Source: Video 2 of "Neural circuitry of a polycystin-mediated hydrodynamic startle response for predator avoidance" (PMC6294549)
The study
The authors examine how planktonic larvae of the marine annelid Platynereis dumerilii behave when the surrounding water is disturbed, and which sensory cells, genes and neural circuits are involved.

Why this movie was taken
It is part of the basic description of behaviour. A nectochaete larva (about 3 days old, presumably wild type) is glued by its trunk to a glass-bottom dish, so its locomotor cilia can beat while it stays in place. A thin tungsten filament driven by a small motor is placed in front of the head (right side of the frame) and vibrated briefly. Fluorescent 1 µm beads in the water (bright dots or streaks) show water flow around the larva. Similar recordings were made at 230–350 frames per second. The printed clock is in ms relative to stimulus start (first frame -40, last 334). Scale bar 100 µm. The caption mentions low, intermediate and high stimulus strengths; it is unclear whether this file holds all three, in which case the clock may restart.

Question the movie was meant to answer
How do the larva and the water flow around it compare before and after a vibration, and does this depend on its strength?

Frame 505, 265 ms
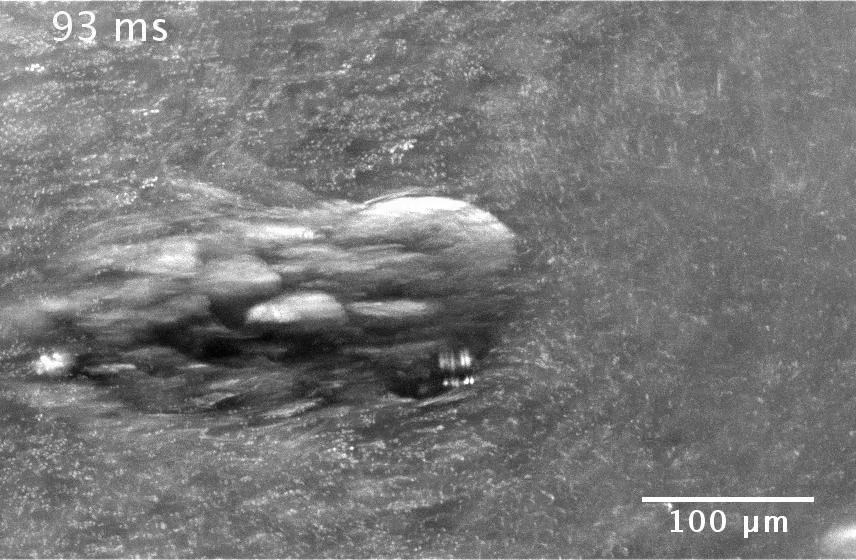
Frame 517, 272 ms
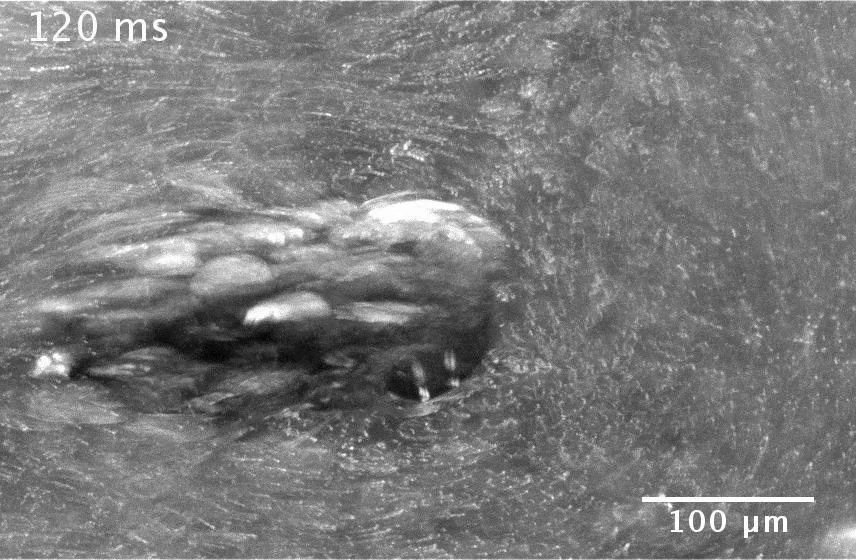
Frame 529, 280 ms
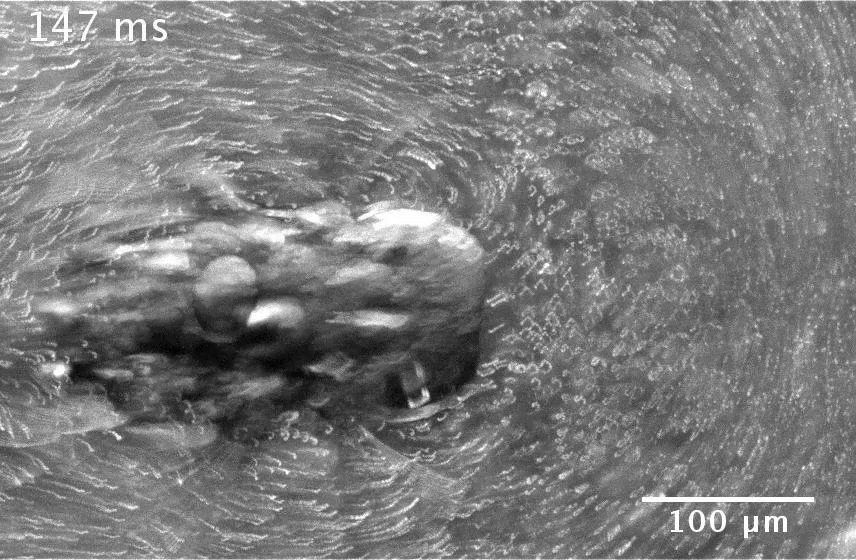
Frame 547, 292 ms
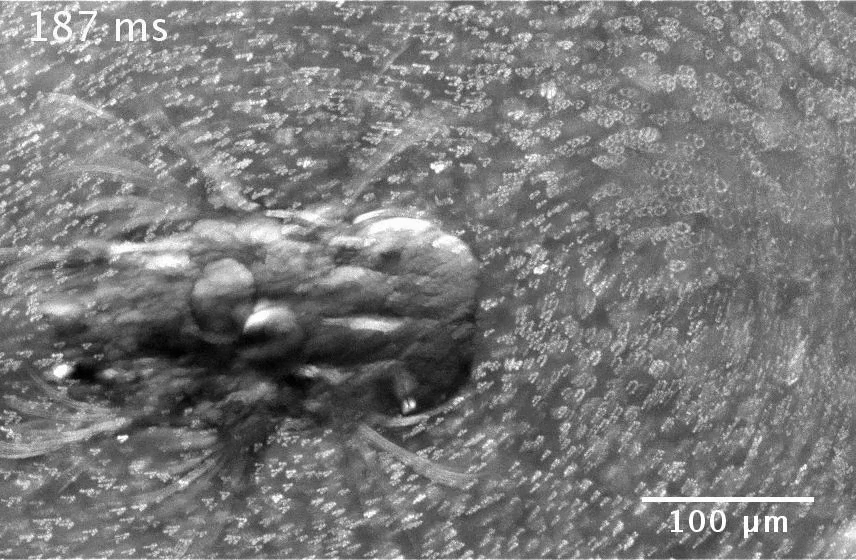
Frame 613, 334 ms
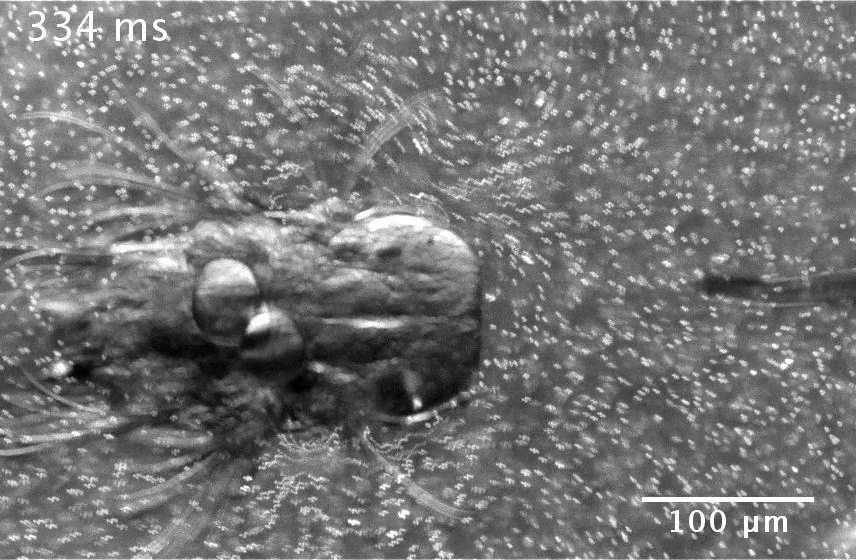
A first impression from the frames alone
Gut droplets are squeezed along the body axis and stay squeezed, acting as an internal force gauge for the startle. Seen: the larger droplet is nearly round at rest (-40 to 26 ms). Once the shaking blur clears (about 147–173 ms), it is clearly narrower along the body than across it, the neighbouring droplet is tilted and reshaped, and both remain so at 334 ms. Neither shows this in trial 1. Known: interfacial tension drives a free lipid droplet toward a sphere, so lasting distortion needs lasting stress. Inference: longitudinal muscles generate sustained internal compression, not just head withdrawal, and the droplet could report contraction force and relaxation. Vibration smear would elongate it along the body, the opposite direction, so blur is a poor explanation; rotation of an already non-spherical droplet remains possible.

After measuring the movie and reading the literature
Startled worm larva squeezes its yolk oil droplet
In one strong startle of one Platynereis larva, a large oil droplet in the trunk became about 12% shorter along the body and 10-13% wider across it while the whole body shortened by about the same fraction, but a second startled larva did not clearly show this.

Two limits come first. This rests on one droplet in one contraction of one larva, and the only other wild-type startle with a visible droplet, video 1, did not repeat it: the droplet's dark cap stays 20-22 px wide in most frames from contracted to recovered. That larva rolls and refocuses, so it is a weak test, but it counts against a general claim. No 3D imaging, muscle paralysis or interfacial tension is available.

Within that event the observation holds. A startled Platynereis larva stops its cilia, raises its appendages and contracts. At rest the large droplet is 72-73 px wide along the body; after the shaking clears it is 62-65 px. Across the body it widens by 10-13%, whichever of its two lower outlines is used. It is still deformed at the end of the clip (334 ms), with at most a slight return.

Shaking alone does not do this. Smear stretches droplets along the body. In video 8 a PKD1-1 mutant is strongly shaken but does not contract; the same measurement gives 71-72 px before, 72-74 px just after and 70-72 px at the end, with no change across. The paper's own plot confirms that such mutants do not respond. The closure-only trial shows no change. In the low-elevation trial two clear droplets do not change; a third, weak one narrows and recovers, unexplained.

Nose and tail landmarks approach by 11-12%, close to the droplet's shortening. The simplest reading, about 75% likely for this event, is that the droplet is carried passively by a trunk that shortens and widens as muscles contract. The paper already reports body contraction and muscle calcium. The cause is inferred. The larva also rolls, so a changed view may contribute; rotation alone would have to match body strain and widen the droplet too.

The force-gauge idea is untested. Each of the four macromeres holds one large lipid droplet, so these are probably yolk lipid inside cells rather than drops in a gut. Slow yolk could hold a shape without lasting stress, and calibrated droplet methods need 3D shape and interfacial tension. Because droplet and body strain match, the droplet may add nothing to body length.

The paper never mentions droplets, lipid or yolk. Figure 1E/F hints at a similar change by eye. I rate this a real but ordinary consequence of contraction, seen once. Decisive tests: 3D imaging of droplets through startles in several larvae, compared with local body strain.

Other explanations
1. Vibration smear or frame merging: about 2%. Smear lengthens droplets along the body (frames 505-521). Same rim method in the shaken mutant gives 71-72 to 72-74 px, never narrower by 9 px. Simulation: at most -3 px, only with max projection at 8 px amplitude.
2. Roll or pitch of a non-spherical droplet: about 17% as main cause, likely a contributor. For: head markings shift, so the larva rotates; video 1, where rotation is also present, shows no consistent narrowing. Against: droplet also widens, and axial strain equals body strain.
3. Focus or refraction change: about 4%. Both lower rims change by similar fractions.
4. Flattening by the neighbouring droplet: about 2% alone, may contribute; the edge away from the contact is narrowed too.
5. Slow rounding in viscous yolk after contraction: does not explain the squeeze but removes the 'lasting stress' inference; cannot be excluded, although the body also stays shortened.

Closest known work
Nearest: PMC6294549 (source, opened in passages and figures): same event, reports whole-body contraction and muscle calcium; droplets not mentioned. What is left as new is only the measured droplet strain in one event and its match to body shortening.
PMC3027123 (opened, passages): one large lipid droplet per macromere, so the droplets are probably yolk lipid inside cells; no droplet deformation in passages read.
PMC9876572 (opened, passages): all larval muscles, startle contraction, acicula tracking, body-length line; no droplet deformation in passages read.
PMC12325631 (opened, passages): oil droplets as stress sensors in zebrafish from 3D shape plus interfacial tension; same principle, calibrated and injected.
PMC11261639, PMC11177778: search results only, hydrostatic skeleton mechanics.

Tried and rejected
Ellipse fits alone (rim switching), replaced by direct rim pairs. Fixed-threshold mutant caps read 67-72 against 64-65 px during recovery because brightness changes; replaced by the rim method, whose half-maximum caps also return to 58-63 px from 59-62 px. Automatic nose at frames 531-543. Second droplet in trial 3: no clean outline. Video 1 cap tracking: usable only as weak counter-evidence. No stress value computed.

